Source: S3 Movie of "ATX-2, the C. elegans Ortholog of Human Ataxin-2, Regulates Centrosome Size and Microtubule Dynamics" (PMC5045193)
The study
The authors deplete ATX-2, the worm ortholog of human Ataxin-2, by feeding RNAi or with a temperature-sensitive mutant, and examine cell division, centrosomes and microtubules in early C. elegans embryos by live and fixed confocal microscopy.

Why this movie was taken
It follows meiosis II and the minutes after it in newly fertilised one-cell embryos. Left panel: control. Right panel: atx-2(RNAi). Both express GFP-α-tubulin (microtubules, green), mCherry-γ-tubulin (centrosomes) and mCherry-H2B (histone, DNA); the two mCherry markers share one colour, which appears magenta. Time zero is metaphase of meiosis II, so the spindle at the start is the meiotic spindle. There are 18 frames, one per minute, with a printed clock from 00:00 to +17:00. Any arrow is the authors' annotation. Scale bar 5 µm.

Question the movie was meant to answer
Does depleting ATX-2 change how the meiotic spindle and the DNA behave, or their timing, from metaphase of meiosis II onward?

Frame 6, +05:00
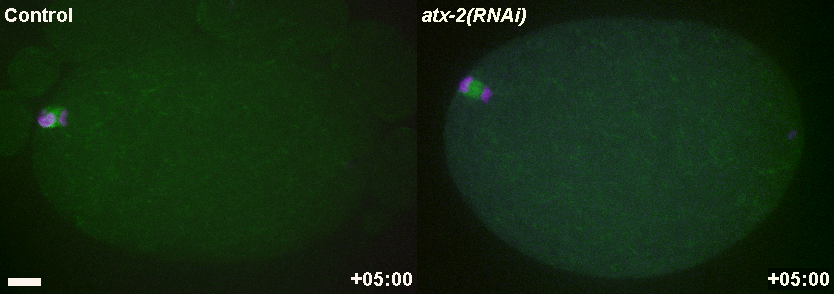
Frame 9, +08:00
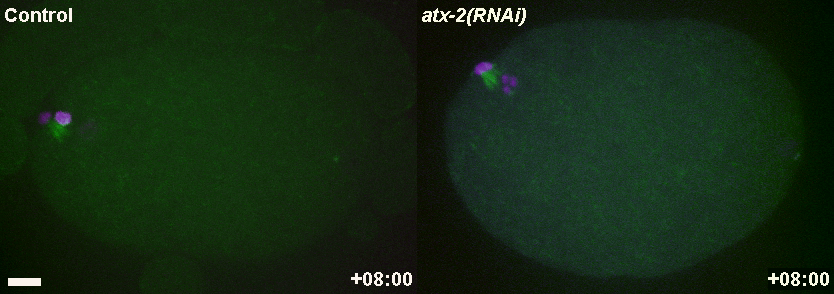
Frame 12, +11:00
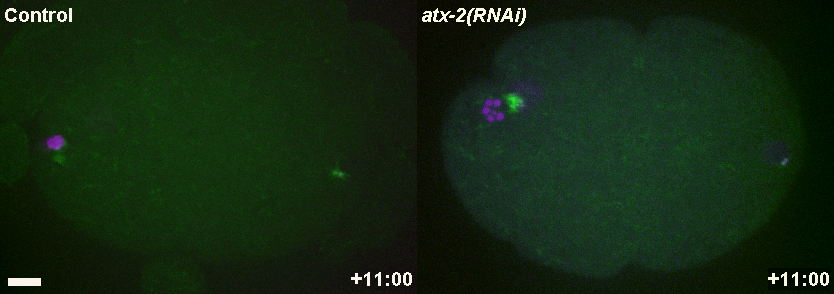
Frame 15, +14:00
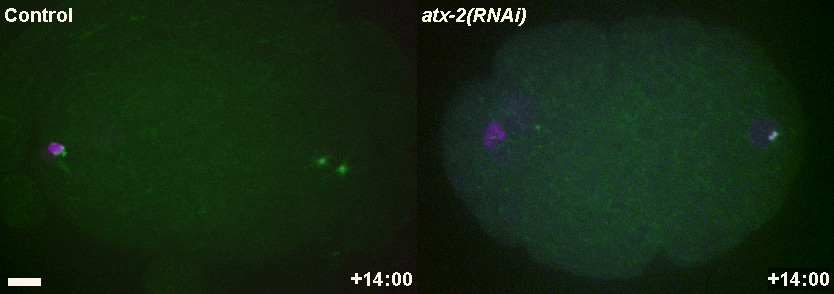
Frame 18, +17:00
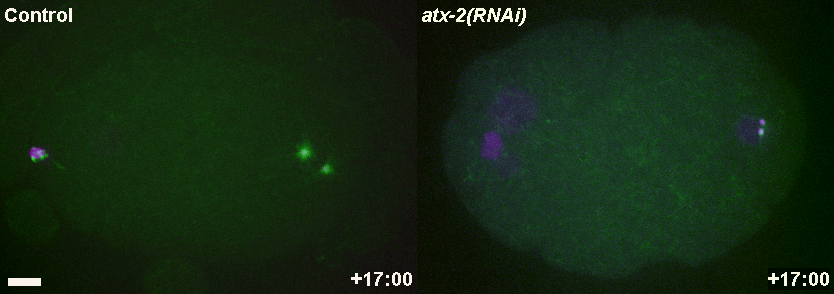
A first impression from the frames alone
The outer chromatids swing around the inner set instead of moving back toward it. The notes describe the outer set as moving inward. Read by eye from the sheets, the two sets do not come closer. Their spacing is about 4.4 µm at +08:00 and about 6 to 6.5 µm from +11:00 onward. The line joining them turns by very roughly 90 degrees, so the set that was cortical ends up deeper and to the side of the pronucleus. Total travel of the outer set is about 11 µm. Anaphase is therefore not reversed, and nothing visible pulls the sisters back together. Inference: local cytoplasmic or cortical flow, or furrow ingression, carries the whole group around after the set loses its hold on the cortex. If so, the lesion would lie in cortical anchoring or ring closure, not in the segregation machinery.

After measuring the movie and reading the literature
Unexpelled worm egg chromosomes drift back inside
In the single filmed worm egg depleted of ATX-2, the chromosomes meant for the second polar body tip over and shift about 12 micrometres inward in the image plane, ending beside the egg nucleus without closing the distance to their sister set; what moves them is not known.

This rests on one atx-2(RNAi) embryo and one control, and the cause of the movement could not be tested. One-minute frames do not preserve the cytoplasmic texture: a matcher that recovers imposed shifts in 3 of 3 windows and follows the chromosomes in 4 of 4 steps finds nothing above its null in 49 windows. There is no depth series and no membrane or ring marker.

What is seen is this. Meiosis II chromatids separate into two sets about 4.5 µm apart with microtubules between them, the outer set at the cortex. That set should leave in the second polar body; the authors say it does not. From frame 9 to frame 18 the sets do not close up overall, the line joining them turns 89°, and the outer set shifts 11.7 µm while the embryo outline stays still. Late spacings are 3.8 to 5.9 µm, not the reported 6 to 6.5, and one value lies below the start.

'Swing' describes only the relative motion. Within the embryo the outer set goes almost straight inward, to about 7 µm below the outline, and ends beside the swelling pronucleus. The plate also tips from edge-on to face-on, so the true motion is three-dimensional and planar spacing cannot rule out approach in depth.

A cortical dent forms where the set leaves, and the set lies beneath its tip at frames 11, 12 and 14. That fits ingression or inward flow. Against it, the set outruns the dent, and outer set, midzone and inner set head different ways. In the control the bright extruded body also moves 6.7 µm, along the anterior edge, so travel alone is not distinctive. The retained body stays unusually condensed, and a polar body lying over the embryo remains a minor rival, opposed by tubulin exclusion in the cytoplasm plane. First-polar-body DNA is not excluded: signal more than doubles and a faint third body appears. An upstream eggshell defect is also possible. A lesion in anchoring or ring closure is inference.

Two other movies were opened and neither covers this stage. The nearest published outcome is the unextruded second polar body that migrates to the pronuclei in gna-2 embryos; chromosomes released back after furrow regression are also known. What is left is a kinematic detail of a reported failure, measured in one embryo.

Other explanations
1. Anaphase reversal: spacing does not fall overall and the line turns 89°; hidden depth and the 3.83 µm value in frame 16 keep it alive. About 0.07.
2. Projection of tilt or depth: tilt is shown and depth is unmeasured. Likely contributes, about 0.6; as sole cause of 11.7 µm, about 0.05.
3. Polar body lying over or beside the embryo. For: the body stays much more condensed than the pronucleus to frame 18, and the control's extruded body slides 6.7 µm. Against: dark GFP holes in the cytoplasm plane, late smoothing, the authors' label. About 0.13.
4. First-polar-body DNA within the bright body. For: signal more than doubles, a third body appears, no first polar body is visible in the RNAi panel. Against: the rise coincides with the tilt, and about six spots resolve. About 0.15.
5. Eggshell defect upstream: another atx-2 allele has eggshell defects and eggshell loss blocks extrusion. About 0.35, compatible with the best explanation; untested here.
6. Microtubule transport: no bundle joining the two sets was noticed from frame 13, but a tubulin remnant persists in frames 14-15 away from the set. About 0.1.

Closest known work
Nearest outcome: PMC1635065 (passages opened): in eggshell-defective gna-2 embryos an unextruded second polar body 'often migrated to meet the pronuclei', usually lagging. Differs in gene and in first polar body failure too.
PMC5045193 (source, passages opened): same embryo and outcome, no kinematics.
PMC7571700 (passages opened): in meiosis I spindle mutants, furrows regress and 'released chromosomes back into the oocyte cytoplasm' (3 of 11 klp-18 or mei-1 oocytes in the passage read), and single furrows ingress beside or toward chromosomes.
PMC12426773 (passages opened): atx-2(b261) has eggshell defects and polar body extrusion failure.
PMC11288632 (passages opened): ATX-2 depletion increases displacement of sperm contents; a lead for flow only.
PMC2323969 (passages opened): actin depletion blocks extrusion; no return path seen.
Left as new: in one embryo, the measured path, 89° turn, tilt to face-on and parting of the midzone.

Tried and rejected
GFP texture matching for flow: first try no better than null; repeated with positive controls, which passed, while the data stayed at null, so uninformative at 1-min spacing. Integrated H2B as a chromosome count: rejected, changes with tilt and display gain. Cleft depth 5.06 µm in frame 13: arrow mask artefact. Stage drift or embryo rotation: outline stable. S1 as a repeat: starts too late. My earlier wording that the control shows no such movement: withdrawn, its extruded body moves 6.7 µm along the edge. My earlier edge-gap start of 4.5 µm: withdrawn, that was centre spacing with no radius subtracted.

